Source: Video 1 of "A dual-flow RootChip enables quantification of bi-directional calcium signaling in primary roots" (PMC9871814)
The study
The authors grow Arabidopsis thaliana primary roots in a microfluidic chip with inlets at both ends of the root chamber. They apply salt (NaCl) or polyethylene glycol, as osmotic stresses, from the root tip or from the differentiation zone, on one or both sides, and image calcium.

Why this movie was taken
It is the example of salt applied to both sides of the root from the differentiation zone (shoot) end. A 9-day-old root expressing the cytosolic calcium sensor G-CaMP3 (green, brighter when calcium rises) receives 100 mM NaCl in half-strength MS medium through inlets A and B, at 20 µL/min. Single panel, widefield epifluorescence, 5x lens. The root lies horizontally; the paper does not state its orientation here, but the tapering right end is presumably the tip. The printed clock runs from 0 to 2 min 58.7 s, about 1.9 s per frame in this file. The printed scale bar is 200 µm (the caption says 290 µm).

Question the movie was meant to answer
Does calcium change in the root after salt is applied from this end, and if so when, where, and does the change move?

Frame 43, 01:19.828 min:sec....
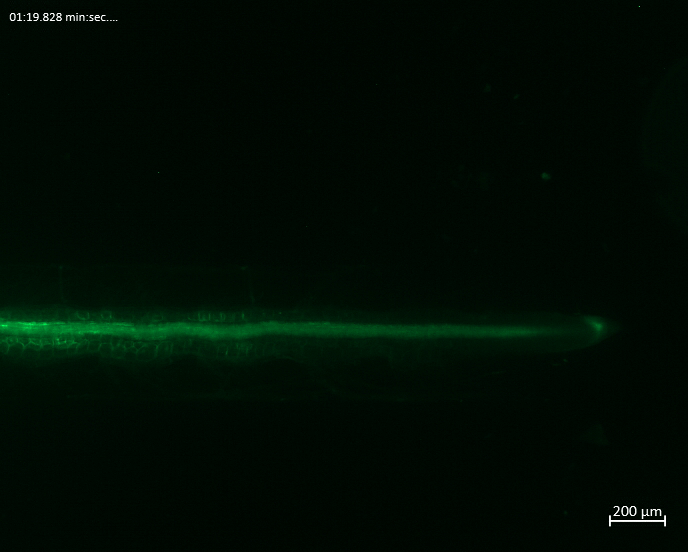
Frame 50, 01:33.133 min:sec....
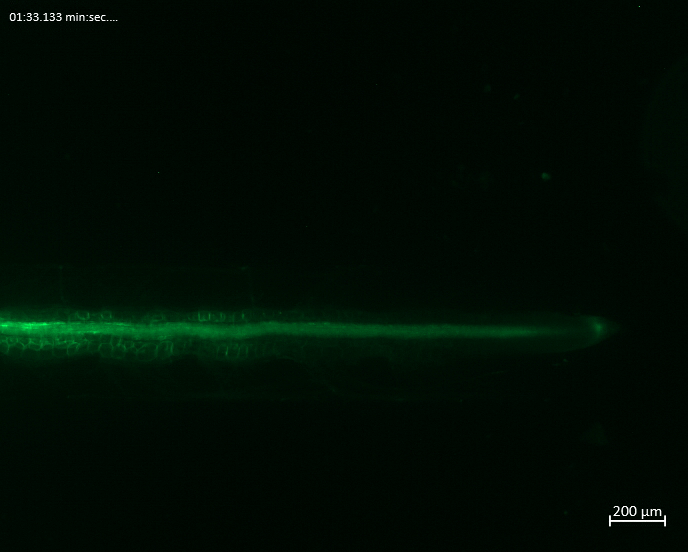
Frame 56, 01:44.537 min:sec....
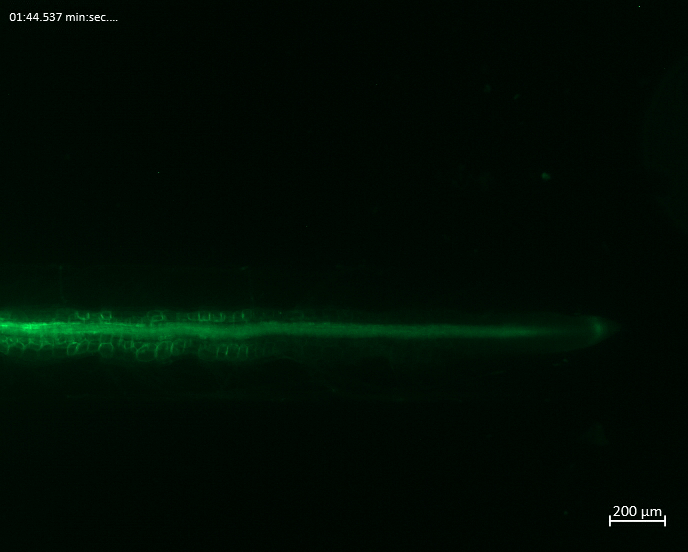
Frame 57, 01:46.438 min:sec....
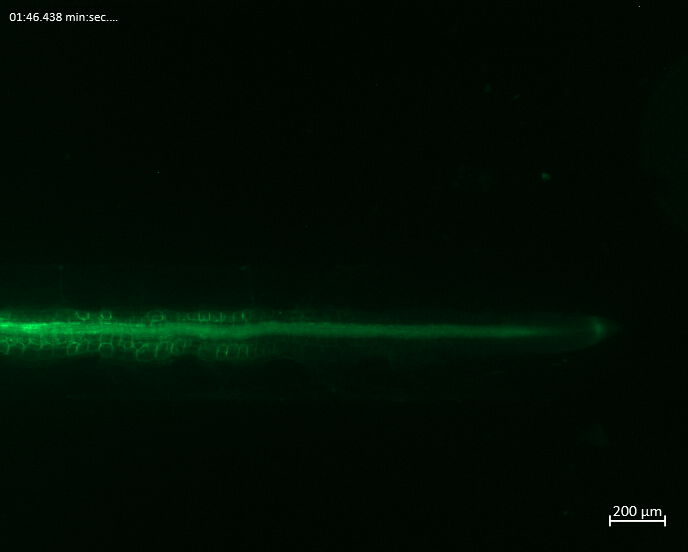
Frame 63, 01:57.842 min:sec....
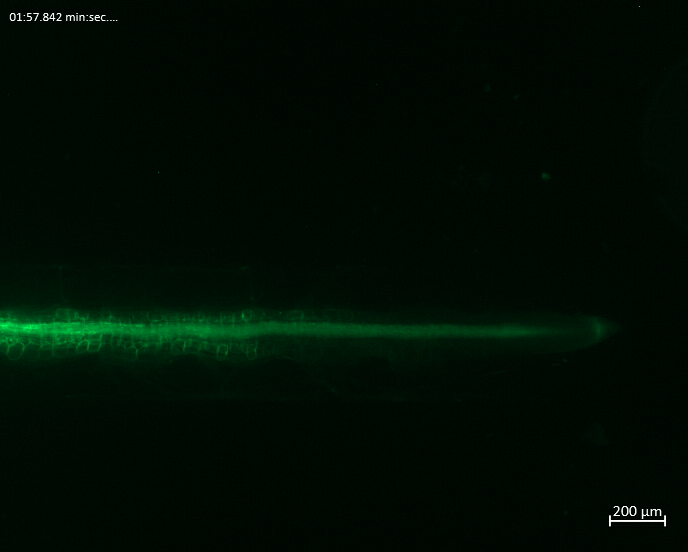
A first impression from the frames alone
Most outer cells respond a second time, more strongly, about 70 s after the first peak. Seen: after the first transient fades by about 57-60 s, the same cells brighten slowly, steepen from about 83 s and peak near 108 s above the first peak over most of the zone. No front moves within the zone. Signal summed across the root width rises and falls with the outlines, while the stele nearer the tip keeps its sharpness, so refocusing is not the main cause. Inference: the second rise may mark a second stage, such as sodium entry or water loss after an initial osmotic trigger, or a second change in salt concentration as the chamber mixes. Per the notes, a companion root with one-sided salt made a single transient, so two-sided delivery may matter.

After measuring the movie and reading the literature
Salt-treated root shows a second, deeper calcium rise
In one salt-treated Arabidopsis root the calcium sensor brightened at about 35-42 s, faded, and brightened again at about 108 s; most spots that lit first lit again, but only half of them more strongly, and the larger second rise came mainly from deeper tissue and from cells nearer the tip.

What cannot be tested comes first: no dye was recorded with this root, there is no iso-osmotic control, the sensor has one wavelength, and no second movie shows the same treatment. The cause of the second rise is therefore open.

What is seen is solid. After salt arrives from the shoot end, the outer cells brighten from about 29 s, the signal moves tipward and inward within seconds, and it fades by about 57 s. A second rise builds from about 60 s and peaks near 108 s along about 900 um on both flanks, later and weaker beyond. Light summed across the root falls and rises again (4098, 3741, 5048), while the stele nearer the tip keeps its width and brightness. A real lamp step, present in the medium control, lifts the whole frame; that is absent here.

The first reader said most outer cells respond again, more strongly. Counting bright outline spots, 64 of the 89 that lit first lit again, but only 44 of 89 more strongly, and 38 spots lit only the second time. An equal search in unresponsive root found one spot. Near the shoot, the outermost lower row was mostly first-only (6 of 7), and allowing for movement does not bring it back, while 13 of 13 spots just inside fired twice. At 620-940 um, inner spots were second-only (20 of 34) or stronger second (12 of 34). The stele also rose more the second time. Against a neat switch between layers, many outermost spots at 270-620 um fired both times, and the upper shootward flank is uncertain. These are spots in one root, and depth is mixed in a 5x widefield image.

Two-phase salt signals are known. Col-0 seedlings given 200 mM NaCl show a second calcium peak 30-120 s later that sorbitol does not give (PMC4344247), although there the second is smaller. That makes sodium a fair suspect, no more. A second change in salt concentration would also explain a synchronous rise, and the quiet outermost row argues against it only weakly. One-sided salt gave a single transient per flank, but that is one other root.

The source paper plots the event: the Fig 4A kymograph shows both bands, the later one brighter, and the n = 10 mean in Supplemental Fig 3b has a low bump near 110 s. Its text describes one spreading signal. What is left as new is only where the two phases sit in the tissue, in one root. Several roots with a ratiometric sensor, dye and matched sorbitol would settle it.

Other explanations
(a) Second change in salt concentration (pump, bubble, late second inlet): about 0.3, untested. For: near-synchronous over about 900 um and both flanks; paper warns of bubbles and mixing; Fig 2D dye images are stills of other runs and do not give timing. Against, weakly: slow build from about 60 s, and the shootward outermost spots, which meet new salt first, mostly stay quiet (6 of 7 lower), though they could be refractory. This would still be real calcium. (b) Salt slowly penetrating to deeper layers: a version of the intrinsic reading, about 0.25. For: inner bias. Against: 13 of 13 inner shootward spots and the stele already fired in the first rise. (c) Refocus, movement or shrinkage as main cause: under 0.05, but it may add to the losses on the upper shootward flank. (d) Glow from the stele: adds to diffuse flank signal, so band averages overstate the outer cells; it does not make sharp new outlines. (e) Lamp or gain: excluded by unchanged background and tipward stele. (f) pH effect on the sensor: about 0.05-0.1, untested.

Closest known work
Nearest opened paper: PMC4344247, aequorin in whole Col-0 seedlings: a first peak, then a second 30-120 s after 200 mM NaCl, absent with sorbitol and in C24; it notes averaging hides second peaks and suggests recording fewer cells. Same: two phases and similar delay. Differs: no cell resolution, second lower than first. Left as new: only where the two phases sit in one root. PMC7503278 (opened in passages): cell-type GCaMP3 lines; salt transients after more than 10 min in the UBQ10 line; two-phase response there to aluminium, not salt, in the passages read. PMC10286661 (opened in passages): two-phase ATP response. Kiegle 2000, Tracy 2008, Choi 2014 and Evans 2016 not opened; Kiegle in particular studied cell-type responses to salt and could hold this result. Searches covered open-access titles and abstracts only.

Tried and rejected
Rejected: lamp or gain step, duplicated frames, drift, defocus. 'Same cells' by fine-pattern correlation: first against second 0.06-0.77, shifted controls -0.29 to 0.31, odd/even reliability mostly 0.86-0.98 but only 0.47-0.76 for some weak patterns; replaced by the spot count. My first statement that outer cells simply fire once was too wide: it holds for the lower shootward row, loosely on the upper flank, and not at 270-620 um. Moving front within the second rise: none ordered at 1.9 s resolution. Failures not used: four zero-valued peak windows in a check and edge jumps in a check. Second burst in Videos 2, 3, 5, 6, 9: not found in outlines.

